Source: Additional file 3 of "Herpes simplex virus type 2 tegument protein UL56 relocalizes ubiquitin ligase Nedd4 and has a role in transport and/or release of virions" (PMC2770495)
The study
The authors examine UL56, a tegument protein of herpes simplex virus type 2, and the host ubiquitin ligase Nedd4. They use live-cell confocal imaging and immunostaining to study where the two proteins are in cells, and compare the growth of wild-type virus and virus lacking UL56. UL56 is a membrane protein anchored by its carboxyl terminus, with most of its length predicted to face the cytoplasm.

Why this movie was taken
It is part of the basic description of UL56 expressed without infection. Vero cells (African green monkey kidney) were transiently transfected with UL56 tagged at its amino terminus with the red fluorescent protein mRFP, and imaged live 48 h later. Red shows mRFP-UL56; there is no other marker. Single panel, showing the protruding portion of a cell. 120 confocal frames, one every 0.99 s, about 2 min in all; playback is ×20 real time. No clock or scale bar is visible in the frames supplied.

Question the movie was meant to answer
How is UL56 distributed in the cell protrusion, and does that distribution change over time?

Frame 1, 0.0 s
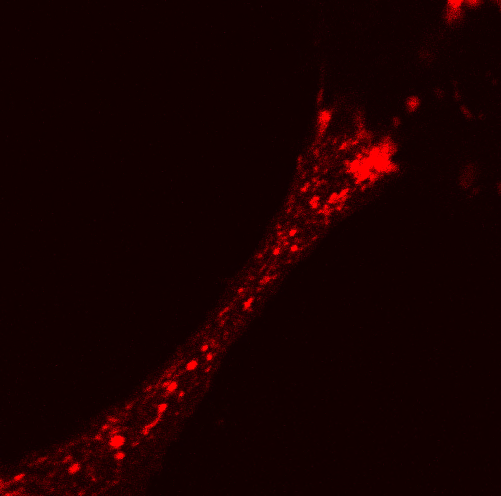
A protrusion of a living Vero cell carries UL56 along its whole length, mostly on discrete structures that are probably membrane compartments. UL56 is anchored by its carboxyl terminus, so the amino-terminal mRFP should face the cytoplasm and mark the outside of any vesicle or tubule carrying it. In other work, tail-anchored proteins insert into membrane after translation and can then spread through the secretory and endosomal systems, whose carriers travel along microtubules on kinesin and dynein. No other viral protein is present, so the movie asks where UL56 goes using host machinery alone, and whether its carriers move within two minutes.

At this moment UL56 occupies many puncta of different sizes and one curved tubule near the broad end, which probably leads to the cell body. Several small carriers in the narrow shaft are elongated along its axis, as expected if they lie on microtubules, though these are unlabelled. A weaker haze, perhaps small vesicles or plasma membrane, fills the outline. The largest pool is an irregular mass near the flared far end, beside thin processes. It could be clustered vesicles or an overexpression aggregate; its saturated signal hides internal structure. Spots beyond the tip may belong to another cell or to fragments. One frame cannot show transport.

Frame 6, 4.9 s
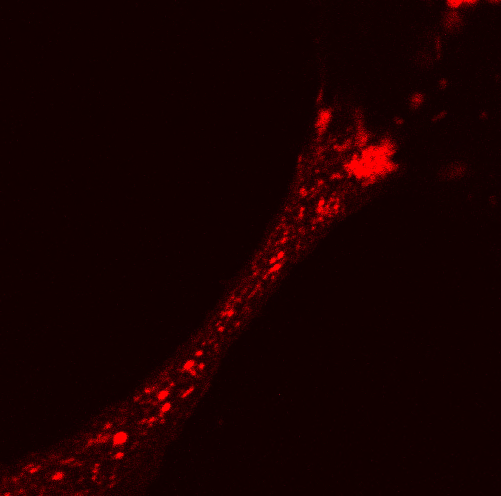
Host machinery is moving UL56-bearing membranes within the protrusion, with no other viral protein present. In the shaft, the small carriers have rearranged almost completely within five seconds while the cell outline held still, so they move independently of the cell. One larger carrier near the broad end drifts toward that end at every step, and another holds for about two seconds before shifting the same way. Such directed motion suggests motors on microtubules, probably dynein if this end leads to the cell body, though a narrow shaft would also steer passive drift. The smallest carriers change too much each second to trace, so their net direction is unknown.

The curved tubule is replaced by separate puncta within about two seconds; it may have retracted, divided or left the focal plane. The distal mass and largest rounded compartment barely move, as expected of tethered or crowded membranes. Spots beyond the tip also shift, making immobile fragments less likely than carriers in a neighbouring cell.

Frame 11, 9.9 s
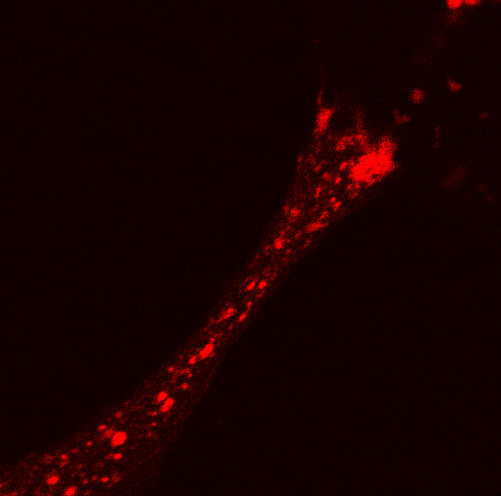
Carriers of UL56-bearing membrane are moving both ways along the protrusion at once, and some change direction. In the mid-shaft, a large carrier advances toward the flared tip, slowing almost to a stop, while a bright group nearer the tip travels toward the broad end. Neighbouring carriers moving oppositely in a still cell argue against cell drift or bulk flow, so my earlier impression of travel mainly toward the broad end was incomplete. Closer to the broad end, a pair of carriers shifts that way for about two seconds, pauses, then returns almost to its starting place.

Runs, pauses and reversals fit host kinesin and dynein alternating on microtubules. In other cells, endosomes and lysosomes carrying both motors behave this way, but these carriers remain unidentified, and confined diffusion may explain the smaller shifts. The largest rounded compartment and distal mass again stay in place, and the overall distribution holds while individual carriers exchange positions.

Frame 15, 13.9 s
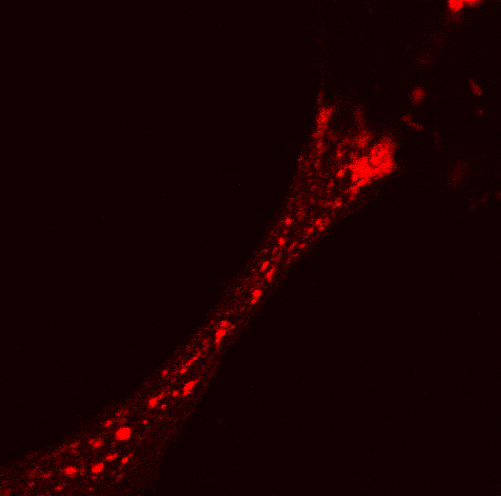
Individual carriers of UL56-bearing membrane are now choosing directions independently. Two neighbours near the broad end, almost touching at first, part: one advances toward the flared tip over about three seconds and then slows, while the other edges tipward before reversing toward the broad end. This divergence strengthens the case against bulk flow and fits motors acting on each carrier, probably kinesin outward and dynein inward. Farther back, two carriers both travel tipward; one stalls after two seconds while the other continues. The large mid-shaft carrier also resumes its tipward advance.

Between these, small puncta line up along the shaft and then appear as a thin streak, perhaps carriers sharing one microtubule or a stretched tubule. The largest rounded compartment creeps tipward by less than its own diameter, so it is slow rather than fixed. The distal mass stays at the tip but changes shape and shows uneven internal signal, which favours clustered membranes over a solid aggregate, though a focus shift could contribute.

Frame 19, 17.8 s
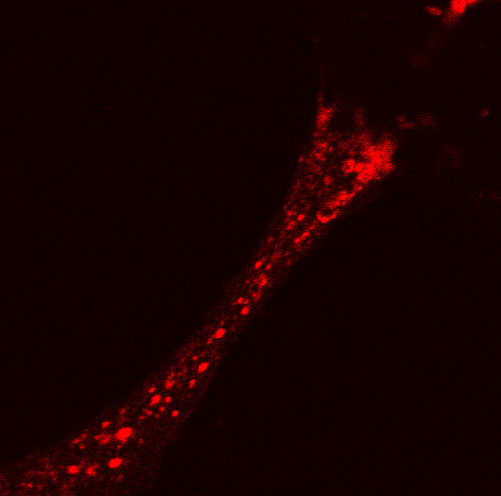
Host transport keeps moving UL56 carriers past one another in the shaft, and each carrier sets its own pace. Near mid-shaft, one carrier moves toward the broad end while a smaller one, which seems to leave the side of a stationary large carrier, moves tipward; by the end they lie side by side. Just beyond them, another carrier advances tipward for about two seconds, then reverses almost to its starting level, as kinesin and dynein taking turns would produce. Nearer the broad end, a large carrier runs tipward for three seconds and stops, while the largest rounded compartment barely moves.

Toward the flare, puncta form a streak, gather into a compact cluster, then spread into a curved shape within about two seconds. This could be a flexing tubule or vesicles meeting; fusion cannot be resolved. Rounded bodies now stand out at the near edge of the distal mass, strengthening the case for clustered membranes. Puncta still fill the protrusion, but the distal mass has begun to fade, to about 85% of its starting signal, as vesicles leaving it or a focus shift would cause.

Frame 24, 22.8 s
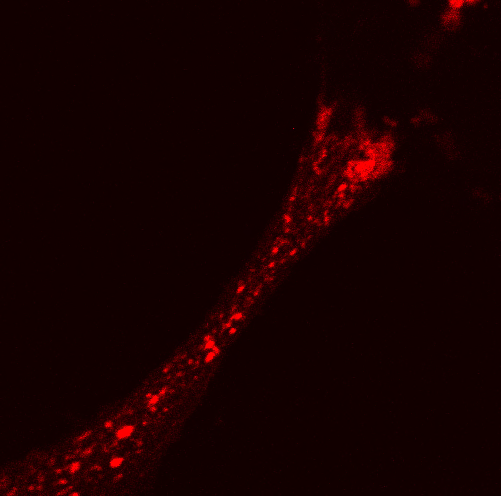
Two large UL56 carriers in the shaft end this interval almost touching, a meeting produced by very unequal movement. The one nearer the tip drifts briefly toward the broad end, then nearly stops. Its neighbour creeps the same way, stalls, and seems to jump tipward in the last second to lie beside it. If this is the same carrier, an abrupt start after a stall fits kinesin engaging a microtubule better than diffusion. Contact need not mean fusion, and both bodies remain distinguishable. Farther tipward, a smaller carrier probably advances over about three seconds and slows to a near halt.

The curved structure at the flare straightens into a streak toward the distal mass, then gives way to separate puncta, so it may have been vesicles in file rather than one lasting tubule. Rounded bodies at the mass's edge are no longer distinct, through rearrangement or a focus shift. The largest compartments near the broad end hardly move. UL56 puncta persist throughout, while the distal mass keeps fading slowly, to about four-fifths of its starting signal.

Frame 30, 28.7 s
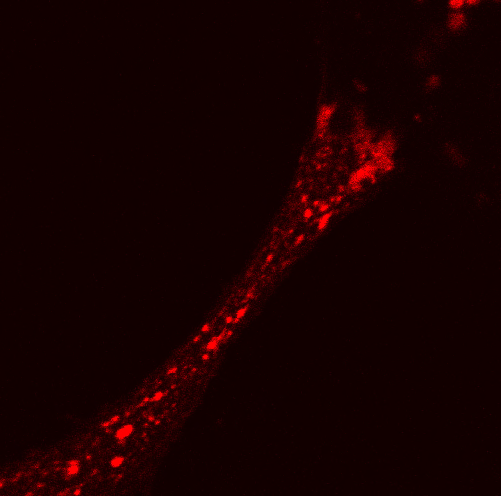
Host motors are drawing several UL56 carriers toward the broad end during this interval, including some probably supplied from the distal mass. A bright carrier near the mass's edge travels into the neck of the flare for about three seconds and then slows, while a streak forms behind it and breaks into separate bodies. The mass also changes outline, so it probably exchanges vesicles with the shaft rather than being an inert aggregate, though a focus shift could alter its shape.

Mid-shaft, one carrier pauses, then makes a sustained run of about four seconds toward the broad end, passing alongside two larger carriers. Such persistence fits dynein on a microtubule, if this end leads to the cell body, better than confined diffusion. The touching pair separates: one member probably moves tipward for two seconds, stalls for three, then advances again, while its partner stays put. Their contact was therefore probably transient, not fusion. The largest compartments near the broad end remain almost stationary.

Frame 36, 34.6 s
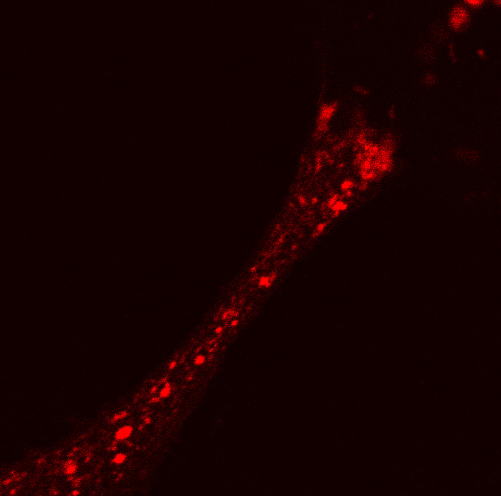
Host motors again separate neighbouring UL56 carriers rather than sweeping them in one direction. In mid-shaft, a large carrier runs tipward, slows over about three seconds, and then holds almost still for another three. A smaller carrier that began beside it edges toward the broad end, as does the larger carrier behind it. Kinesin probably drove the run; the halt could reflect tethering, opposing dynein or crowding, none of which is labelled.

In the neck of the flare, two bright carriers converge into a tight cluster, linger, then loosen as part of the cluster shifts back tipward. Material that seemed to be leaving the distal mass may therefore be shuttling locally rather than being exported to the cell body. The mass loses its elongated lower edge and becomes rounder and more granular while rounded bodies appear beside it, again favouring packed vesicles, though focus could contribute. The largest compartments near the broad end stay put. Puncta still line the shaft, but the mass holds only about three-quarters of its starting signal.

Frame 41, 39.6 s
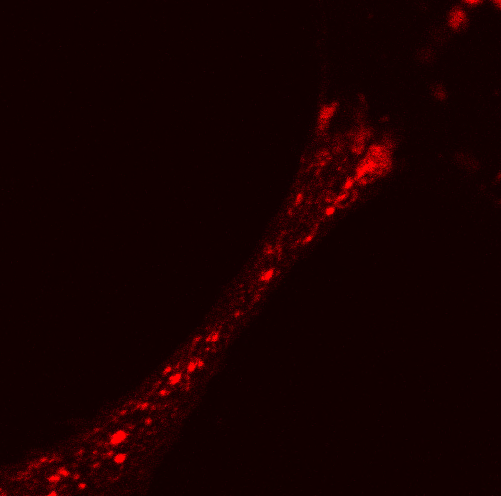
Two UL56 carriers in the shaft move toward each other and then both turn back, the clearest paired reversal so far. The large mid-shaft carrier, which had been holding still, picks up speed tipward for about three seconds, while a smaller one leaves the neck of the flare toward the broad end. A short distance apart, both reverse, and the larger returns almost to its starting level. Coordinated switching between kinesin and dynein could explain this, but shared obstruction or coincidence is equally possible.

Nearer the broad end, a small carrier probably runs up beside a slowly drifting large one, while another large carrier creeps tipward to join them. Close to the cell body's presumed side, one carrier waits three seconds and then moves toward it.

In the neck, the cluster loosens into a row of bodies with a curved, perhaps tubular, segment. The distal mass regains an elongated lower edge, so its earlier rounding was temporary, as expected of rearranging membranes or a focus shift. Its signal is nevertheless about a third below the start, while puncta near the broad end stay bright.

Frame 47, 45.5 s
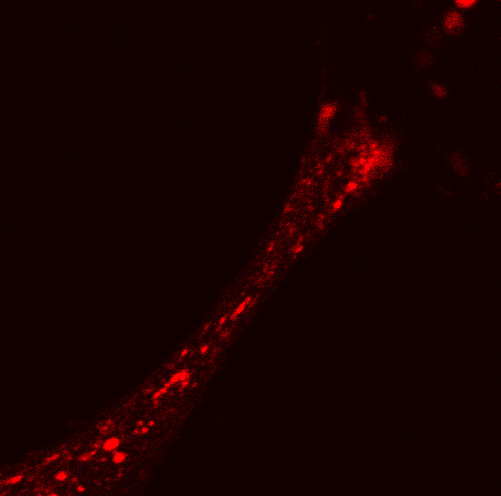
Motors are now bringing several UL56 carriers together while sending others past them. In the proximal shaft, two large carriers close their gap over about four seconds, while a file of smaller ones forms behind them, including at least one that probably ran tipward. By the end they look like one elongated body with a beaded tail. This could be docking, fusion or tubulation, but an earlier pair touched and then separated. Alongside, a small carrier lingers for about three seconds and then runs tipward past the group, as another drifts steadily toward the broad end, probably on different microtubules or motors.

The large mid-shaft carrier continues its return for two seconds, edges back tipward, pauses, then moves toward the broad end again. It looks stretched while moving, consistent with motor pulling, though two carriers in file would look similar. The largest compartment creeps toward the broad end while its neighbour stays put, so the cell itself is not shifting. The distal mass resolves into puncta within one second, supporting clustered vesicles but suggesting a focus change.

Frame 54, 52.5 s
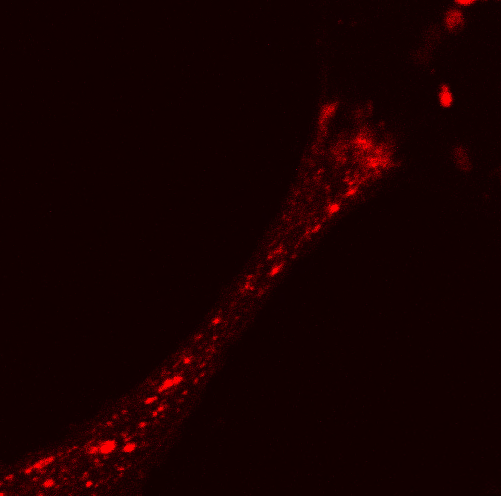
Host motors reverse the large mid-shaft UL56 carrier and drive it tipward on one of the longer runs so far. It moves toward the broad end for about two seconds, then a carrier, probably the same one, appears farther tipward and keeps advancing, with a brief slowdown, until the end. This fits kinesin taking over from dynein, although identity across the turn is uncertain. Meanwhile a small carrier behind it waits about three seconds, drifts toward the broad end and stops, so opposite motion continues in the same shaft.

The beaded group of carriers shortens as its tail gathers against the larger body, but a separate body then stands off the broad-end side. This favours temporary docking over complete fusion, though fission is possible. Beside the largest compartment, its neighbour moves tipward by about its own diameter, then holds still, so these large membranes are mobile too. The distal mass loses its distinct puncta again, supporting a focus change. Its signal is now little more than 60% of the start, while the broad end has not dimmed, so the balance of visible UL56 is shifting away from the tip.

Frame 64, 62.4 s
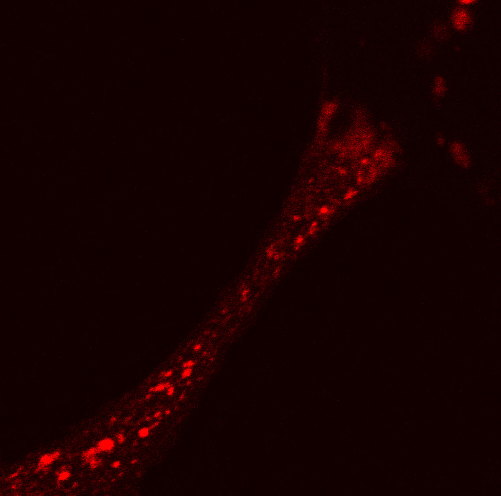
Host transport gathers UL56 carriers in the neck of the flare and then separates them again. The carrier on the long tipward run probably continues into the neck while a brighter one drifts back to meet it. They pack into a compact cluster within about five seconds, and two seconds later there is a file of three bodies, whose leader moves tipward and then returns. This favours temporary crowding or docking over stable fusion, though exchange of membrane cannot be excluded.

Beside the largest compartment, the neighbouring large carrier holds still for about eight seconds, then advances tipward in the last two. A tether releasing or kinesin engaging could explain so abrupt a start. Farther tipward, the beaded group also breaks into separate bodies, strengthening the case against its complete fusion.

In the distal mass, puncta and short streaks emerge as the bright core dims, fitting dispersing vesicles or a focus shift. UL56 still occupies the whole protrusion, although bright carriers have thinned in the narrow mid-shaft.

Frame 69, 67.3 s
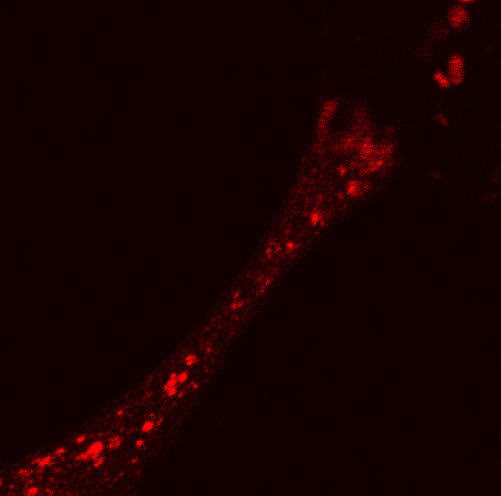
Host motors keep shuttling UL56-bearing membrane along the lower edge of the flare. An elongated carrier runs tipward into the distal mass for about two seconds, then a body that is probably the same one backs out for two and stops near its start as a broader cluster. Kinesin and dynein alternating would produce this, and it supports local exchange between mass and neck. The file in the neck only drifts slowly toward the broad end.

Nearest the presumed cell body, a large carrier runs steadily that way throughout, as sustained dynein pulling would produce. Beside it, an elongated compartment gives way within a second to two bodies that part, by fission or because two were touching. The largest compartment creeps toward the broad end while a neighbour edges tipward, and the beaded group regathers into a compact cluster.

Beyond the tip, a large body travels for about three seconds and stops beside a nearly stationary one, favouring transport in a neighbouring cell, though a loose fragment remains possible.

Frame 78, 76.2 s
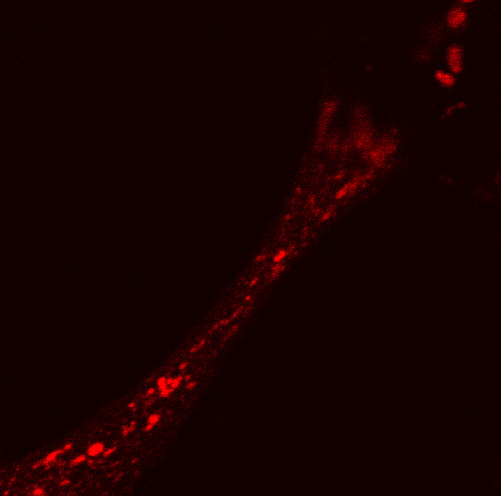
Host motors now feed the clustered carriers in the proximal shaft instead of scattering them. A UL56 carrier on the broad-end side probably starts tipward at about 67 s, slows after 70 s and has joined the cluster by 75 s, while a smaller pair probably drifts in from the tip side. Approach from both ends without the cluster moving suggests a local docking or crowding site. Its members remain partly distinct, so clustering need not mean fusion.

In the neck of the flare, a bright carrier travels toward the broad end for about three seconds and draws up to a slower one. They stay paired for roughly four seconds, then look like one elongated body. This is a better candidate for fusion, though tight overlap would look the same.

Mid-shaft, small puncta give way to thin axial streaks, as a tubule or carriers following one microtubule would. The largest compartment stays put but loses its attached neighbours and looks smoother, so they were probably docked rather than part of it.

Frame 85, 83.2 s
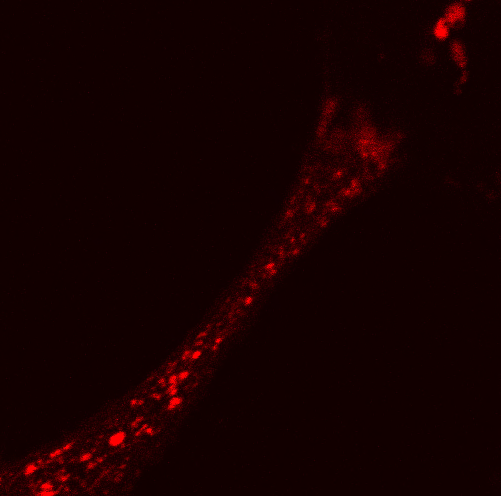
Host motors now reverse the largest UL56 compartment. It had drifted slowly toward the broad end, by more than two of its own diameters between about 35 and 72 s; from about 79 s it travels tipward by roughly one and a half diameters. The run is therefore a change of direction rather than release from a fixed position, as a switch from net dynein to net kinesin pulling could produce, though a loosened tether may contribute.

A large carrier ahead of it leaves behind a smaller body, which was docked or pinched off. It advances for two seconds, stalls for about four, then jumps to the edge of the proximal cluster. That cluster meanwhile loosens into separate bodies along the shaft, again favouring crowding over fusion.

In the neck, the elongated body I proposed as a fusion candidate resolves into two; one probably runs toward the broad end after 81 s while the other stays behind, so fusion is now less likely.

Beyond the tip, a body runs past its neighbour for about four seconds and stops beside another, strengthening the case for transport in an adjacent cell.

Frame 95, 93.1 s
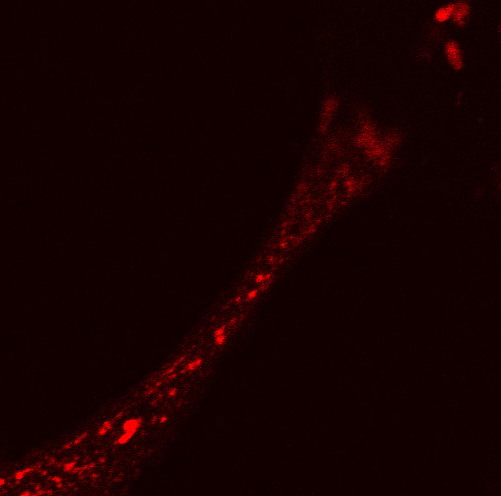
Host motors are moving even the largest UL56 compartments tipward in stages. The largest one, having stopped, holds still until about 86 s, advances roughly one diameter over four seconds, then slows. Behind it, a large carrier from the presumed cell-body side travels the same way from the start, slowing after 86 s. In the last two seconds an elongated body, probably this carrier after a sudden speed-up, lies against the compartment's rear. Brief kinesin pulling between tethered or balanced states would produce such steps. The contact could be docking or early fusion, but earlier pairs mostly separated.

Farther tipward, the proximal cluster empties. One carrier runs out of it for about two seconds, then slows; others follow, forming a mid-shaft file by 90–91 s that is down to a tight pair by 93 s. This weakens my suggestion of a fixed docking site, favouring temporary crowding. In the neck, one carrier probably dashes into the flare between 88 and 90 s and stops there, while carriers just behind it hardly shift, so there is still no bulk flow. Puncta in the flare blur and the distal mass is down to about a third of its starting signal, perhaps largely through focus.

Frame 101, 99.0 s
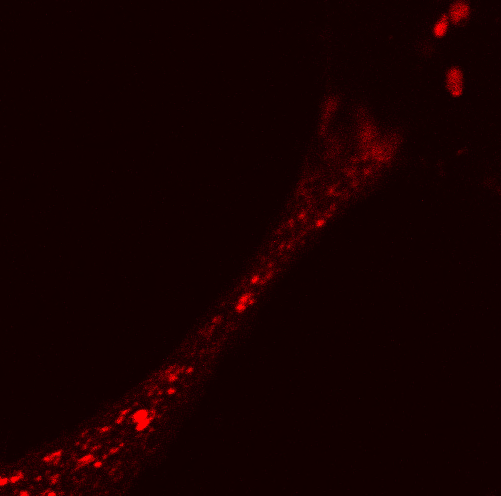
Kinesin probably sends the mid-shaft UL56 carriers tipward here, in long runs that begin and end independently. The tight pair creeps until 94 s, runs together for about three seconds, then stops just behind a nearly stationary carrier. Two carriers ahead of them crowd together at 94 s and part: one stays while the other keeps going tipward for about five seconds to the start of the flare. A runner leaving its neighbour behind again rules against bulk flow.

The body behind the largest compartment closes up against it within a second. The joined mass advances tipward by less than its own length until 96 s, then holds, while its lobes shift orientation. Contact lasting six seconds through movement makes firm docking or early fusion more plausible than for earlier pairs, although two lobes remain.

Beyond the tip, one body leaves its partner and another speeds up after 97 s, both toward the broad-end side, as expected of transport in a neighbouring cell. UL56 puncta still reach from the broad end into the flare, but the distal mass and the thin processes beside it remain faint and blurred together, as loss of focus at the tip would produce.

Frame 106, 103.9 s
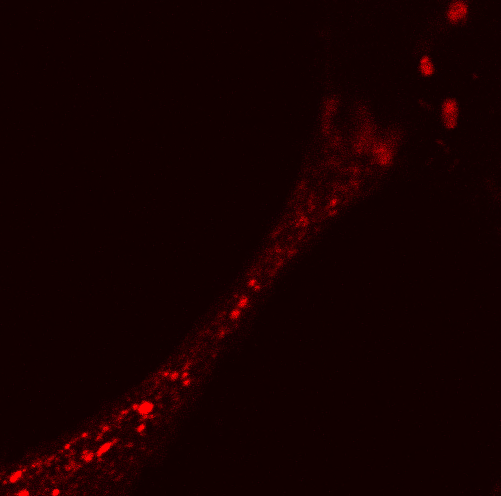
Host motors pull apart the joined compartments that seemed most likely to be docked firmly or fusing. The rear body stretches away from the largest UL56 compartment by 100 s, is clear of it by 101 s, and then creeps farther toward the broad end, while the largest compartment barely moves. The contact was therefore probably temporary docking; dynein may have pulled the rear body off.

In mid-shaft, two neighbouring carriers move toward the broad end together, slow by 102 s, and return tipward together. A carrier just ahead hardly shifts, so bulk flow is unlikely. The gap between the pair more than doubles on the way out and shrinks on the return, so they are not rigidly joined; a loose link or separate carriers switching motors at about the same time fits better than both riding one sliding microtubule.

At the flare, a carrier accelerates tipward along the lower edge and by 104 s has probably entered the distal mass, where a bright spot appears. This supports motor-driven supply of the tip, probably by kinesin, even though the mass itself has faded to about a third of its starting signal.

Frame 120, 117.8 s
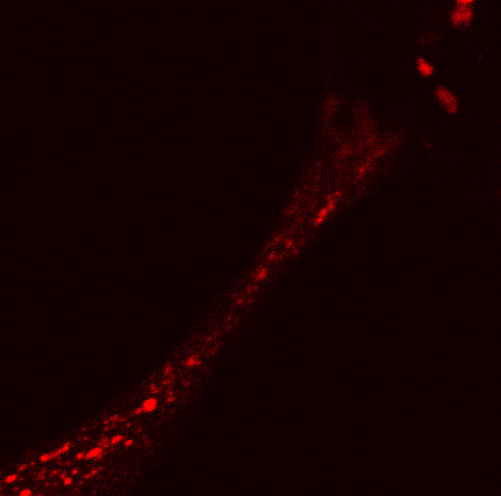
Kinesin probably drives a carrier of UL56-bearing membrane out of mid-shaft and into the flare. The mid-shaft neighbours advance slightly, slip back by 109 s, then separate: one stays nearly still until about 113 s while another heads tipward from about 111 s. It probably speeds up after 113 s and by 118 s has joined an elongated file along the flare's lower edge, though its identity is uncertain in the crowded neck.

Opposite traffic continues nearer the broad end, where a small carrier and an elongated compartment drift toward the presumed cell body. The largest compartment, almost stationary, stretches at 113–116 s and rounds up again, as opposing motors or a briefly docked vesicle would produce.

The distal mass's bright spot disperses into faint puncta and streaks, so the new arrival did not build a lasting pool. UL56 still occupies the whole protrusion, but the mass now gives less than a third of its starting signal. The thin processes beside it have faded as much and blurred, which points to loss of focus at the tip as well as any real dispersal. Beyond the tip, one body moves away from its partner and then returns, consistent with transport in a neighbouring cell.

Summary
Host cell machinery carries UL56 on many small membrane carriers along the protrusion, with no other viral protein present. UL56 is membrane-anchored, so mRFP probably marks vesicles and short tubules, while a weak haze could be plasma membrane or tiny vesicles. Small carriers had rearranged by 5 s while the cell outline held still. From 10 s, neighbours moved in opposite directions, paused and reversed, which argues against bulk flow and fits kinesin and dynein on microtubules, although neither motors nor tracks were labelled. In other work, UL56 binds the neuronal kinesin KIF1A (PMC2922189); whether it acts here is unknown.

Carriers met and parted repeatedly: a pair touching at 23 s had separated by about 25 s, and a pair joined at 93–99 s was apart by 101 s. Temporary docking or crowding therefore explains most contacts better than fusion. Even the largest compartment was slow rather than fixed: it drifted toward the broad end by more than two diameters between about 35 and 72 s, then advanced tipward by almost five in steps until 104 s. The bright distal mass loosened into puncta and dimmed steadily throughout, despite a carrier probably arriving at 104 s.

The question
UL56 lies mainly on discrete puncta and some elongated structures throughout the protrusion, with a weaker haze and, initially, a concentrated pool at the flared tip (0 s). Its distribution changes at two scales. Individual carriers shift within seconds, in both directions (10–18, 40–48 and 94–104 s). Over two minutes, the tip pool falls to about two-thirds of its starting signal by 45 s, two-fifths by 83 s and under a third by 118 s, while carriers nearer the presumed cell body stay bright.

The movie clearly shows a punctate, dynamic distribution in this protrusion. It only partly answers the slower change, because the tip also goes out of focus, and it cannot identify the compartments or motors. In transfected Vero cells, the related pseudorabies UL56 marks Golgi membranes and puncta that are partly early endosomes (PMC6585060), so those are candidates.

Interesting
1. The distal pool may disperse or be exported, but focus loss is the better-supported explanation for much of the fading. The broad end does not fade, so uniform bleaching is a poor explanation. The thin tip processes lose as large a share of signal as the pool and blur, and the missing signal does not reappear in the shaft or at the broad end. Confidence in real export is low. Fast z-stacks with a volume marker, plus photoactivated UL56 at the tip, would separate these.

2. The largest compartment reverses from slow drift toward the broad end to stepwise tipward travel, turning at about 72 s and moving clearly after 79 s. It could shift its motor balance or be released from a tether. Confidence is high for the movement and low for the cause. Imaging with labelled microtubules and endosome or lysosome markers, then nocodazole and kinesin or dynein inhibition, would test it.

3. Two mid-shaft carriers reverse together at 100–104 s while a neighbour hardly moves. Their gap more than doubles and then shrinks, so they might be loosely linked or switch motors together; coincidence is possible, and one sliding microtubule is less likely. Confidence is moderate for the pairing and low for the mechanism. Faster two-channel imaging with microtubules and statistical tracking of many pairs would tell.

